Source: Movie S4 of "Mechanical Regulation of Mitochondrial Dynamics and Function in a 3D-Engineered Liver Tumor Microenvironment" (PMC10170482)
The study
The authors grow two human liver tumour cell lines, HepG2 and Alexander, either as ordinary monolayers or inside soft porous 3D collagen scaffolds, and compare cell shape, proliferation, mitochondria and metabolism.

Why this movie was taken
It is part of a test of how scaffold-grown cells respond to a mitochondrial stress, 649 nm high-fluence, low-power laser light delivered through a fibre taper for 90 min. Untreated controls are in separate movies. HepG2 cells grown in a scaffold for 7 days were loaded with dyes before irradiation: calcein-AM (green, retained in live cells), ethidium homodimer (EthD-1, red, binds nuclei of damaged or dead cells) and Hoechst 33342 (blue, nuclei). The single panel is a 3D reconstruction of spinning disk confocal stacks over time; the white lines outline the imaged volume. The collagen is not labelled. The frame interval and scale are not given; there is no printed clock.

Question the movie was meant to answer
Does the viability of HepG2 cells in the scaffold change during laser irradiation, and if so, when and where in the volume?

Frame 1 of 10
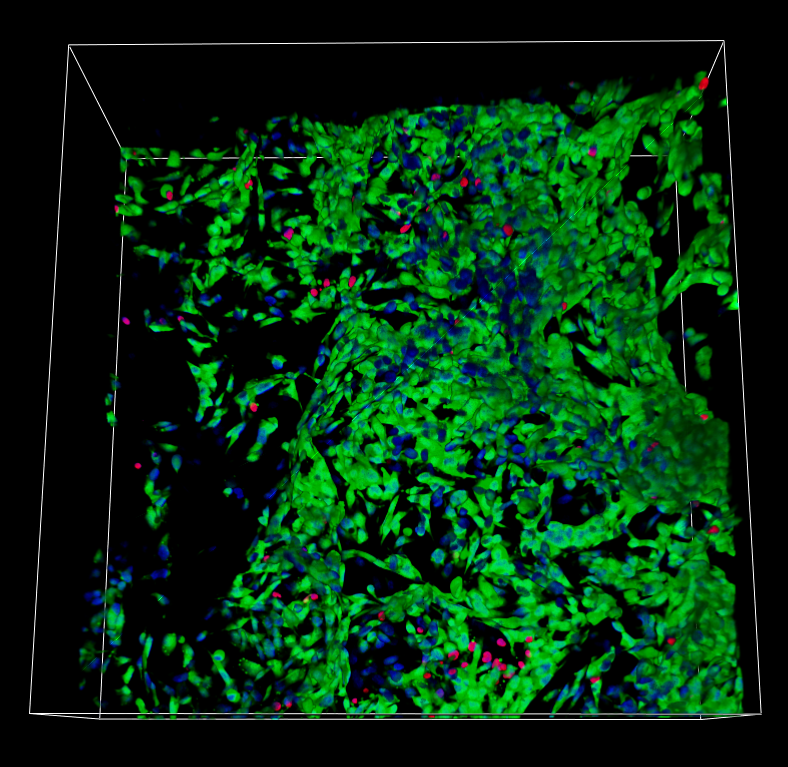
HepG2 liver tumour cells have colonised the unlabelled collagen scaffold over seven days, and they probably trace its walls: they form continuous sheets around cell-free gaps that are likely pores, with looser, spindle-shaped or stellate cells bridging between them. A living cell's esterases cleave calcein-AM, and its intact plasma membrane holds the product in. EthD-1 reaches DNA only once that membrane fails, so the pair reports membrane integrity, while Hoechst marks nuclei regardless.

The laser is meant to stress mitochondria. In other cells, high-fluence red light is thought to act through cytochrome c oxidase, raising reactive oxygen species, depolarising mitochondria and triggering apoptosis. Membrane rupture comes late in that sequence, so cells could be committed to die while still holding calcein.

At the start the culture is mostly viable: calcein fills most cells, many of them spread and in contact with neighbours. EthD-1 marks scattered single nuclei and one cluster of a dozen or more near the front edge of the volume, probably deaths that predate irradiation. Some nuclei, notably a patch in the central sheet, carry Hoechst with little calcein and no EthD-1. Those cells may have loaded or retained calcein poorly, or their cytoplasm may be too dim to render, so they cannot be called dead.

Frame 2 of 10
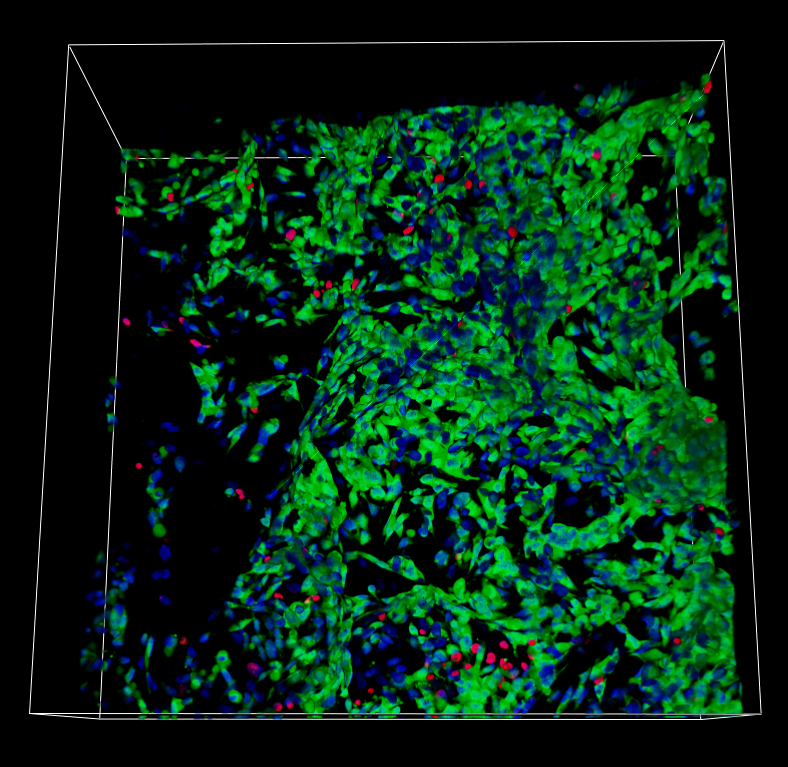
Most HepG2 cells keep their plasma membranes sealed over this interval, while a few more lose theirs: only about 2% of nuclei hold EthD-1, barely more than before. The new ones lie mainly among the sparse cells lining the large gaps on one side of the scaffold, plus one or two in the dense sheet. In another sheet cell, a nucleus that was weakly positive now stains strongly, as expected when more dye reaches DNA through a failed membrane. The cluster near the front edge keeps largely the same nuclei, so death is not visibly spreading from it. So few scattered losses could be background turnover as easily as laser damage.

An earlier sign of injury appears along the rear margin, where spread cells now carry small, smooth, round calcein-filled bodies with no evident nucleus. These are probably membrane blebs, still sealed enough to hold dye. Blebbing with ion influx and swelling is a feature of oncosis in other cells (PMC3513597), though apoptotic cells bleb too.

Calcein weakens relative to Hoechst across much of the culture, exposing more nuclei, yet most cells keep their spread shapes and exclude EthD-1, so mass rupture is unlikely. Total calcein signal falls by about 14%, against 2-3% per frame in the untreated HepG2 movie. Unless imaging differed, slow leakage or export therefore fits better than bleaching alone, with continuing Hoechst uptake adding to the contrast. The calcein-poor central patch also remains mostly EthD-1-negative, which supports not counting those cells as dead.

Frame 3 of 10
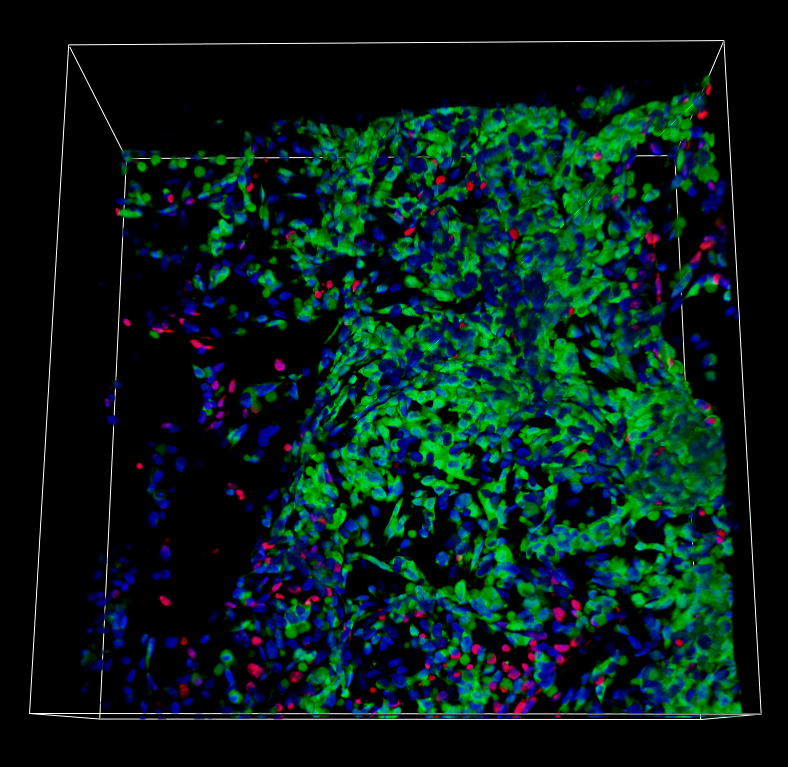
HepG2 cells are now losing membrane integrity in groups, faster than over the previous interval, so background turnover alone is a weaker explanation than I suggested: EthD-1-positive nuclei rise from about 2% to 6%. At pore margins, cells on thin bridging strands and in a spread, stellate group held calcein one frame ago; many have now lost it and their nuclei bind EthD-1. Several nuclei carry both Hoechst and moderate EthD-1, probably cells whose membranes are just becoming leaky. Around the front cluster, many more nuclei have turned positive, so death there is now expanding.

Blebbing has become widespread. Along the rear margin the small round bodies have grown into large, smooth calcein-filled spheres, some as big as a cell body and without an evident nucleus, while the cells beside them have dimmed and lost their spread outlines. Similar bodies now stud the cord and the front tissue. Many of these cells have lost most calcein but still exclude EthD-1, so swelling and blebbing probably come before full rupture.

The dense sheet, including its calcein-poor centre, stays largely EthD-1-negative. Sparse cells may lack protective contacts, or receive more light or dye; the fibre's position is unknown. Delayed rupture fits mitochondrial injury, but these dyes cannot identify the cause or separate apoptosis from necrosis.

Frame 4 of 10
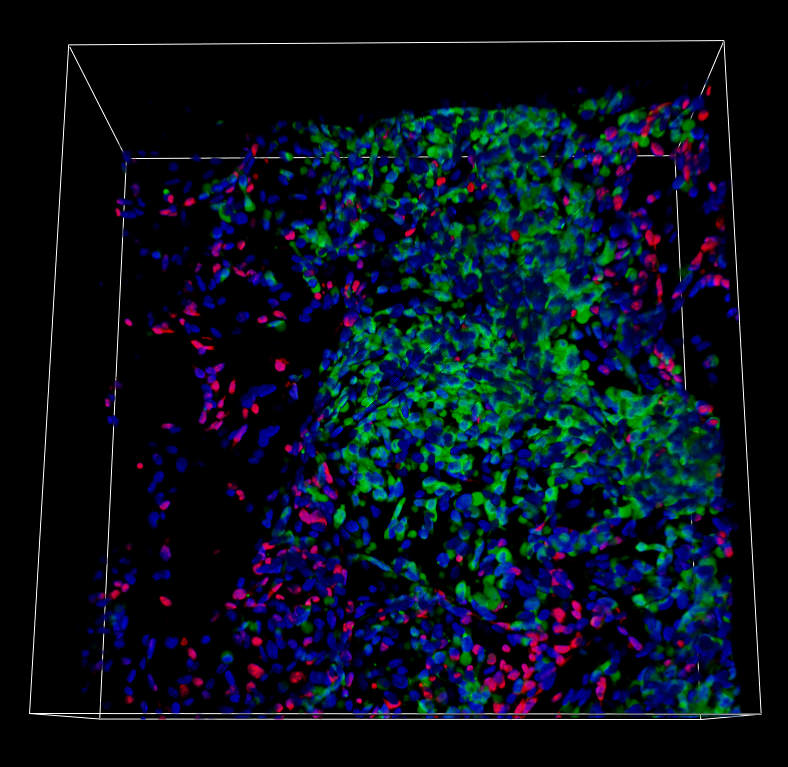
HepG2 membrane failure now reaches well-connected tissue as well as isolated cells. A cell layer along the rear edge, largely continuous and calcein-filled one frame ago, has lost most of its calcein, and many of its nuclei bind EthD-1. This weakens my idea that cell contacts protect. New EthD-1-positive nuclei also line the dense sheet's pore-facing margin, and the front cluster keeps expanding.

Calcein loss outpaces EthD-1 staining. A thick bridging cord and much of the front sheet beside it have dimmed sharply, yet most of their nuclei still exclude EthD-1. Bleaching alone would not readily explain such patchy loss while the central sheet stays brighter. These cells are probably leaking calcein through early membrane damage, before enough EthD-1 enters to stain DNA, though active export remains possible.

Most of the large calcein-filled blebs at the rear corner have vanished, leaving nuclei with little calcein and often no EthD-1, so the bleb stage there was short. The central sheet survives best, but it too is dimmer, and smooth round calcein-filled bodies are now more numerous at its margins, so it may be entering the blebbing stage that the rear cells passed through earlier.

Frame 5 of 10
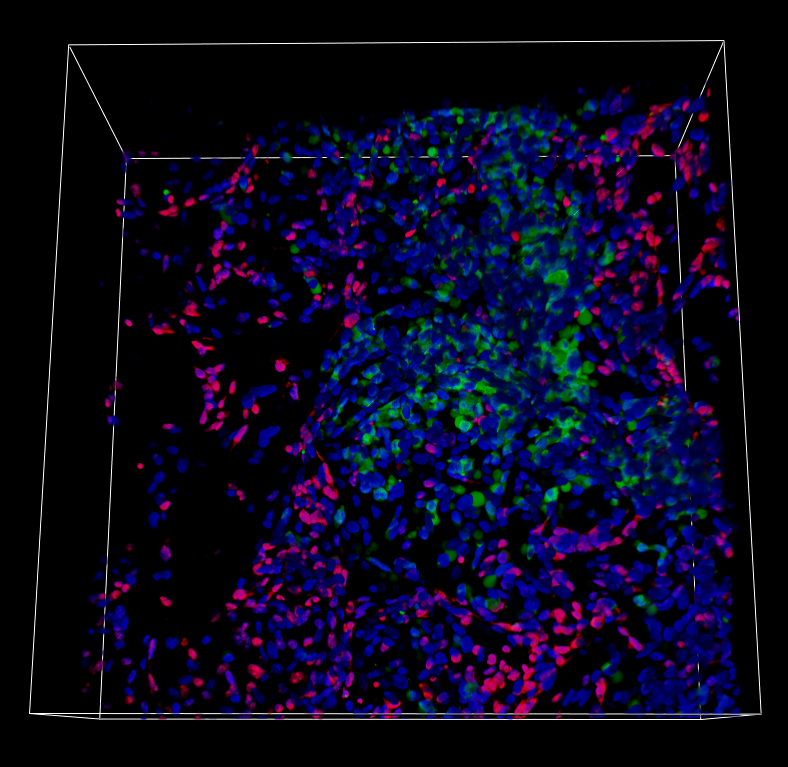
The HepG2 culture is now losing calcein almost everywhere, including the central sheet that had held out. Only patches of its cells stay bright, while their nuclei mostly still exclude EthD-1. The bridging cord shows the likely next step: its cells had dimmed one frame ago with few stained nuclei, and now many of those nuclei bind EthD-1. This strengthens the idea that calcein loss precedes full membrane failure. The delay varies, since the front sheet beside the cord has lost nearly all its calcein yet remains largely EthD-1-negative.

New EthD-1-positive nuclei also appear among the rear cells and at the central sheet's front margin, so damage is advancing from the periphery inward, perhaps following light, dye or oxidant exposure.

Smooth, round calcein-filled bodies persist beside dimmed cells, some without an evident nucleus. These are probably swollen blebs with sealed membranes, and their retained signal argues against uniform bleaching. Swelling would fit failing ATP-dependent volume control, though ATP is not measured here.

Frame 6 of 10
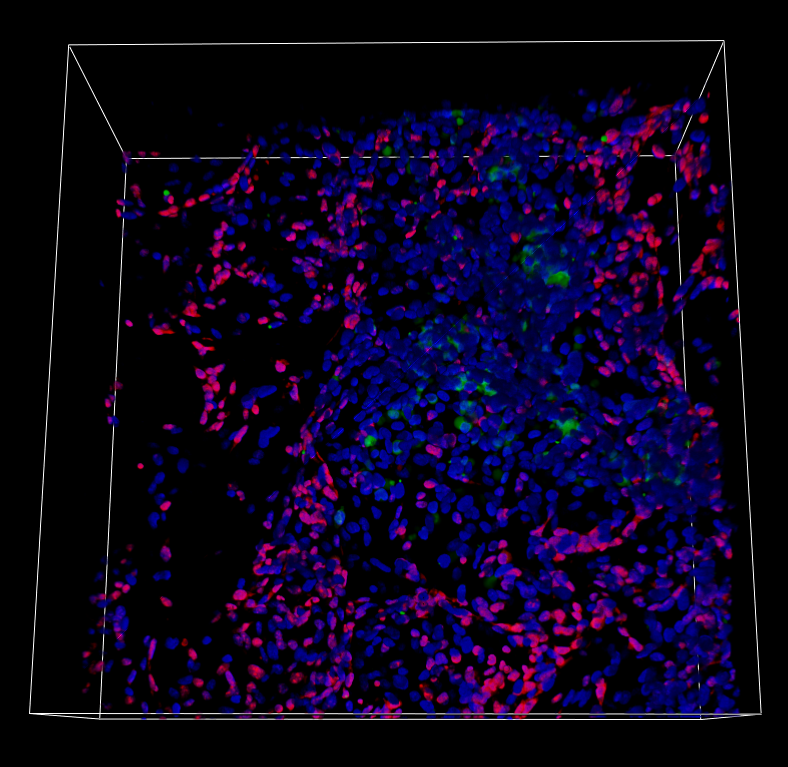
The central HepG2 sheet now loses most of its remaining calcein within one interval, leaving only a few small groups and single cells bright. Their dye retention beside dark neighbours points to cell-by-cell differences in leakage or export more than uniform bleaching. Most of the smooth round bodies at the sheet's margin have also gone dark or vanished, so if they were sealed blebs, that state was brief: they probably burst, leaked or detached.

As calcein runs out, EthD-1 entry spreads, from about 22% to 35% of nuclei. The front sheet beside the cord, emptied of calcein one frame ago, now begins to stain in turn, and more nuclei turn positive among the rear cells, while those already stained at pore margins stay so. EthD-1 also faintly marks scattered nuclei inside the central sheet, some mainly along one edge, as expected if dye is just beginning to enter. Most sheet nuclei still exclude it, so these cells are compromised but not demonstrably dead. EthD-1 is larger than calcein and highly charged, and DNA in outer dead cells may trap it, so the inward pattern I described could partly reflect slow dye penetration. Nuclei largely keep their positions and outlines, without obvious widespread fragmentation.

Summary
HepG2 cells colonise the scaffold as dense sheets, with sparser cells bridging likely pores. Intact cells retain calcein, whereas failed membranes admit EthD-1 to the nucleus. In frames 1-2 most cells are spread and calcein-filled, and deaths are few and scattered, but blebs already form along the rear margin in frame 2. Between frames 2 and 4, sparse pore-lining cells, a rear cell layer and the area around the front cluster lose calcein, and many of their nuclei bind EthD-1. By frame 5 calcein falls in the central sheet too, and by frame 6 only small groups and single cells keep it, though most sheet nuclei still exclude EthD-1. In frames 7-10 calcein is almost gone and EthD-1 keeps entering, including in the central sheet.

Calcein loss therefore usually comes first and EthD-1 entry follows after a variable delay, typically about two frames; in roughly four-fifths or more of the nuclei that could be scored, calcein fell first. That order fits progressive membrane injury, possibly downstream of mitochondrial oxidative stress, which was not measured. No interval is given; if ten frames span the 90 min evenly, the main calcein loss falls roughly 20-50 min in, and EthD-1 is still rising at the end.

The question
Yes, viability markers clearly change. EthD-1 marks about 2% of visible nuclei in frames 1-2, 13% in frame 4, 35% in frame 6 and 64% in frame 10, while nuclei with calcein beside them fall from about 86% to 44%, 3% and under 1% in frames 1, 4, 6 and 10. EthD-1 appears first and most densely among pore-margin, rear and front-edge cells. The central sheet keeps calcein longest and reaches about 6% EthD-1-positive in frame 6 and 41% in frame 10. These are thresholded counts from one projected view.

Even frame 10 does not show that every cell is dead, because about a third of nuclei still exclude EthD-1 despite calcein loss. The outside-to-inside pattern could also reflect dye access or light distribution, since the fibre position is unknown. In the untreated HepG2 movie (identified by file order), calcein falls only about a fifth over ten frames and EthD-1-positive nuclei stay near 3-4%. If both were imaged alike, bleaching and imaging light alone are poor explanations and the laser is the likelier cause. One sample each, with unknown intervals and dye loads, cannot settle it.

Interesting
First, many cells pass through a calcein-poor, EthD-1-negative state, clearest in the cord (frames 4-5) and the sheet (frame 6). Many later bind EthD-1, so it usually looks like an early leak on the way to failure, though export or bleaching may contribute. I am confident of the order, less of the cause or whether it is reversible. Stopping the laser mid-course, reloading calcein-AM, blocking export and adding dyes of graded size would test this.

Second, smooth calcein-filled bodies bud from rear-margin cells in frame 2, swell and spread by frame 3, vanish there by frame 4, become more numerous at the central sheet's margins in frames 4-5 and mostly disappear by frame 6. They are probably swollen blebs, pointing to failed volume control or lytic death. Similar blebs appear late in the untreated movie (seen in frames 7 and 10) without new EthD-1 staining, so blebbing is not specific to the laser and need not mean death; irradiated cells bleb earlier and go on to fail. Confidence is moderate. A membrane label, an ATP sensor and inhibitors of apoptosis or regulated necrosis could separate the causes.

Third, EthD-1 also fills thin cell processes outside nuclei, already at pore margins by frames 2-4, and parts of the cord in frames 5-6. It may bind cytoplasmic RNA, which would mean these cells keep their shape and contents after permeabilisation. Confidence is low to moderate, given rendering blur. RNase treatment after fixation, with higher-resolution imaging, would test it.

